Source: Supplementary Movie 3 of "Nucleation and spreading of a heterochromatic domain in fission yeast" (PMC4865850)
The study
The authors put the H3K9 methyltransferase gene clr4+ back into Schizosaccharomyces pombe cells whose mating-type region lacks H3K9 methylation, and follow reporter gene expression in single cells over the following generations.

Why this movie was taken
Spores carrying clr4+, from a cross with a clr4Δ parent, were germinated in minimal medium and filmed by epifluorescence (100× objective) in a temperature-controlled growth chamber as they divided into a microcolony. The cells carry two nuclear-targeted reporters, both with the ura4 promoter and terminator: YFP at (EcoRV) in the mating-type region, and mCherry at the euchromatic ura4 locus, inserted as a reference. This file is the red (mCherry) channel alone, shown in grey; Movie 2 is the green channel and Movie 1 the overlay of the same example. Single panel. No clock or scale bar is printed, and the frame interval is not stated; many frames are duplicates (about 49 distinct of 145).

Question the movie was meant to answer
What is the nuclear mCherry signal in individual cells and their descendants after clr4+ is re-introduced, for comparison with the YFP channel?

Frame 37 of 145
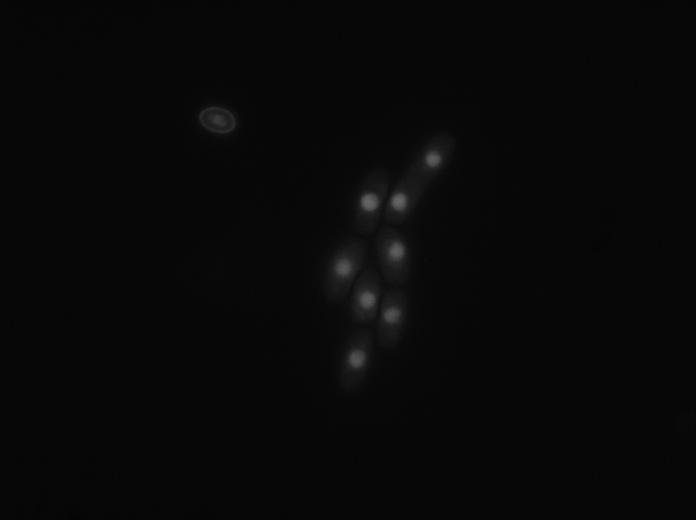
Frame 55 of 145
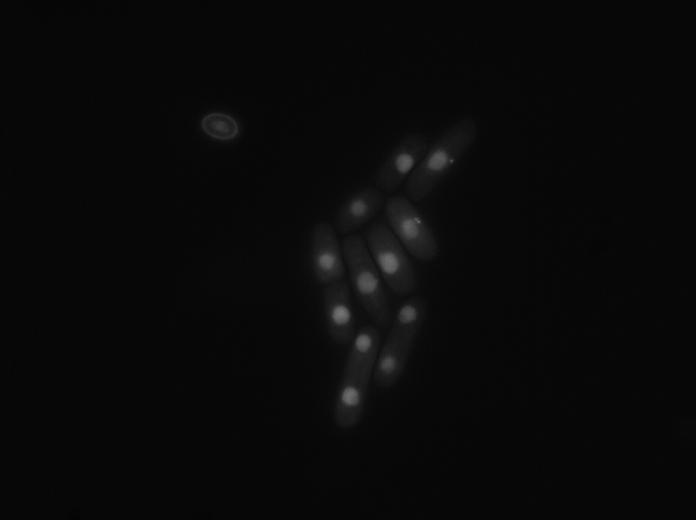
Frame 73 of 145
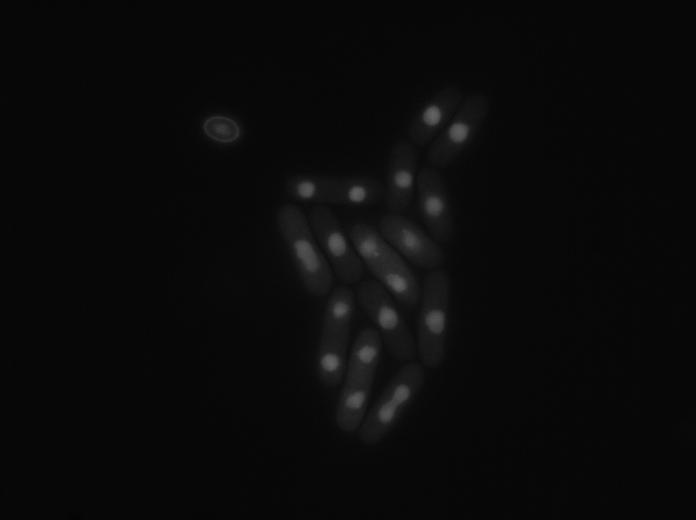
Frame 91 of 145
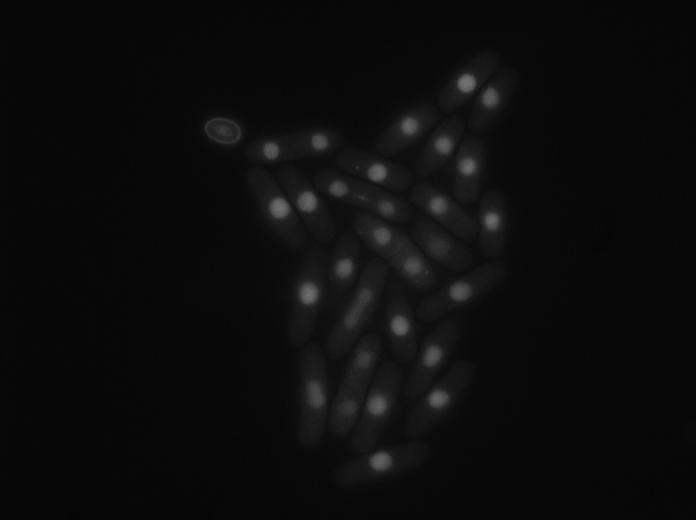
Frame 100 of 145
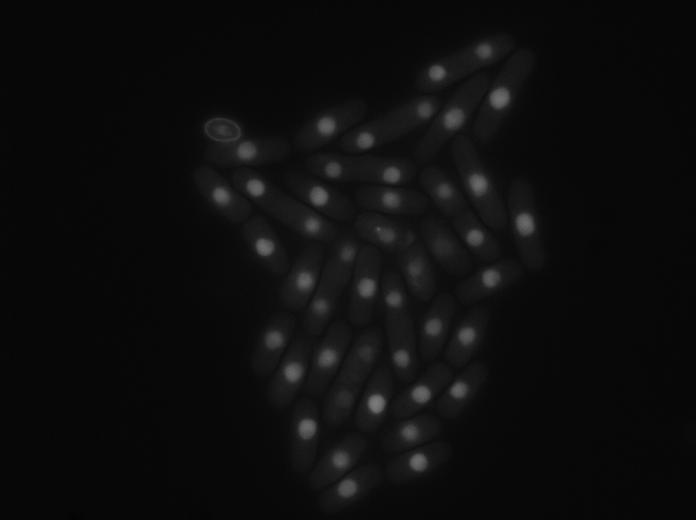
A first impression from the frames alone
Three of eight cells in one generation stall, while the other five lineages build almost the whole colony. Seen: tracing the pedigree back, all three long-term stalls begin in cells born at about the same time (eight cells, frames 37-42). Two are touching first cousins; the third is from the other founder and does not touch them. They stop at different stages: one before nuclear division, two after nuclear division but before separation. The later, much larger generations show few comparable stalls. Inference: a random death rate would not readily cluster in one generation. A transient insult around frames 46-70 (light dose, medium or temperature change), damage carried from the spore and exposed after a few divisions, or a cost that appears some generations after clr4+ returns could all do this. With only three events, chance remains possible.

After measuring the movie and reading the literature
Three of eight young yeast cells stall
In one yeast colony, three of the eight cells of an early generation stalled (two never completed a division while they could be followed, one completed a single very late one), while their three sisters and the 30 other cells scored afterwards all divided; with so few events in one colony this could be chance.

No control or second colony is available, so nothing here tests a cause. The movies show one colony in two channels.

The cells descend from one pair. By f42 there are eight, in four sister pairs. Five go on dividing. Three stall, and they are the three the first reader named. C, broad and bright in YFP, never divides its nucleus. D, its touching first cousin, divides its nucleus late (f70) and remains a two-nucleus body for many images. H, from the other founder, divides its nucleus on time (f55) and is never seen to separate. One correction: D does come apart at f100. Neither half is seen to divide again, and one turns intensely red and disappears.

Are stalls confined to this generation? By hand tracing, all six earlier cells divided, all ten of the next generation by f85, and all twenty of the one after by f106. That is 3 of 8 against 0 of 36. Three random stalls would fall in this generation with P = 0.004, but in any one generation with P = 0.10, or 0.29 if the touching cousins are one event. Scored strictly, D divided and its two halves failed: 2 of 8 here and 2 of 12 next, P about 0.13. The claim that random death would not readily cluster is too strong, though the first reader did allow for chance.

The number of stalls is harder to dismiss. At the published 2% per generation, three or more in 44 cells has P = 0.06. Some stress is likely (inference). Light is plausible: 650 ms per image, and cumulative dose slows yeast growth. But 30 of 30 later cells divided under continued imaging. A brief insult at f46-70 is not excluded: specks first appear at f55. It fits poorly with five contemporaries dividing at f52-61. Silencing is unlikely: C and D keep YFP and silenced clones grow, although H is dim as it stalls.

One feature deserves notice. About 80% of sisters of dying fission yeast cells fail to divide or divide only once in published work; here three of three founded growing lineages. Three pairs are too few to conclude unequal inheritance.

The paper mentions no arrest in the passages read; Figure 3b shows the bright corpse without comment. Verdict: a real observation, cause unknown, most likely sporadic stress-related arrest with chance grouping. Scoring arrest by generation in several microcolonies, with and without light and with clr4-delta spores, would decide.

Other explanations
1. Brief shared insult around f46-70, about 15%. For: both founders; bright specks first appear beside A and C at f55, and the image-to-image change has a small peak at that image (0.88, against 0.64 before and 0.62 after), which may simply be the several divisions then. Against: five contemporaries divide at f52-61; stages differ. Focus was not measured and no log exists.
2. Cumulative light dose acting on one generation, about 8%. For: 500 ms YFP plus 150 ms mCherry per image; growth loss in yeast follows cumulative dose and can be delayed. Against: 30 of 30 later cells scored divided under continued imaging. Frame interval unknown, so dose cannot be computed.
3. Damage carried from spore or cross, exposed after a few divisions, about 12%. For: early, both founders. Against: 3 of 3 sisters fertile, so missegregation at the birth division, which would harm both sisters, is unlikely.
4. Cost of clr4+ return or silencing, about 3%. For: H's YFP is already low as it stalls. Against: C and D keep strong YFP; silenced clones grow. No clr4-delta control.
5. Contact effect between C and D, about 2%. For: they touch. Against: H does not touch them; other neighbours divide.
6. Tracking, focus or duplicate-frame artefact, below 2% for the stalls themselves: same bodies in both channels over many distinct images.

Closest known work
Nearest opened: PMC5332158 (Spivey 2017; passages read). Fission yeast die at about 2% per cell per generation regardless of age; 66% of last sisters of dying cells never divided and 14% divided once then died. Same: sporadic death with mixed arrest shapes. Different: 3 of 8 in one generation here, and 3 of 3 sisters thrive; it follows old-pole lineages in a microfluidic device, not germinated spores. Left as new: only the grouping and the spared sisters, in one colony.
PMC5597794 (Nakaoka 2017 commentary; passages read): 0.5-1.2% death per generation without stress; death rate slow to return to normal after oxidative stress. Its primary paper PMC5478097 was found, not opened.
PMC7718758 (Schmidt 2020; passages read): growth loss set by cumulative light dose, onset can be delayed; measures growth rate, not arrest by pedigree.
PMC528784 (not opened; abstract opening): UV-irradiated germinating spores delay in G1, a first-cycle effect.
No paper found, in these searches, on arrest clustered by generation after spore germination.

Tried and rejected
Automatic nucleus linking produced impossible divisions (of C and H) and many lost tracks, so counts are manual. Seeded early intensity tracks merged onto neighbours and were discarded (first table), so no early intensity difference is claimed. Bright specks in both channels beside A, C and D at f55-64 were considered as a lesion; A has one and divides at f58-61, and similar specks appear elsewhere later. Focus loss as the reason for missing division was rejected for C, D and H, which are seen in both channels. A possible late stalled cell near H at f121 divided or was lost in crowding and was not resolved; later generations are incompletely scored.

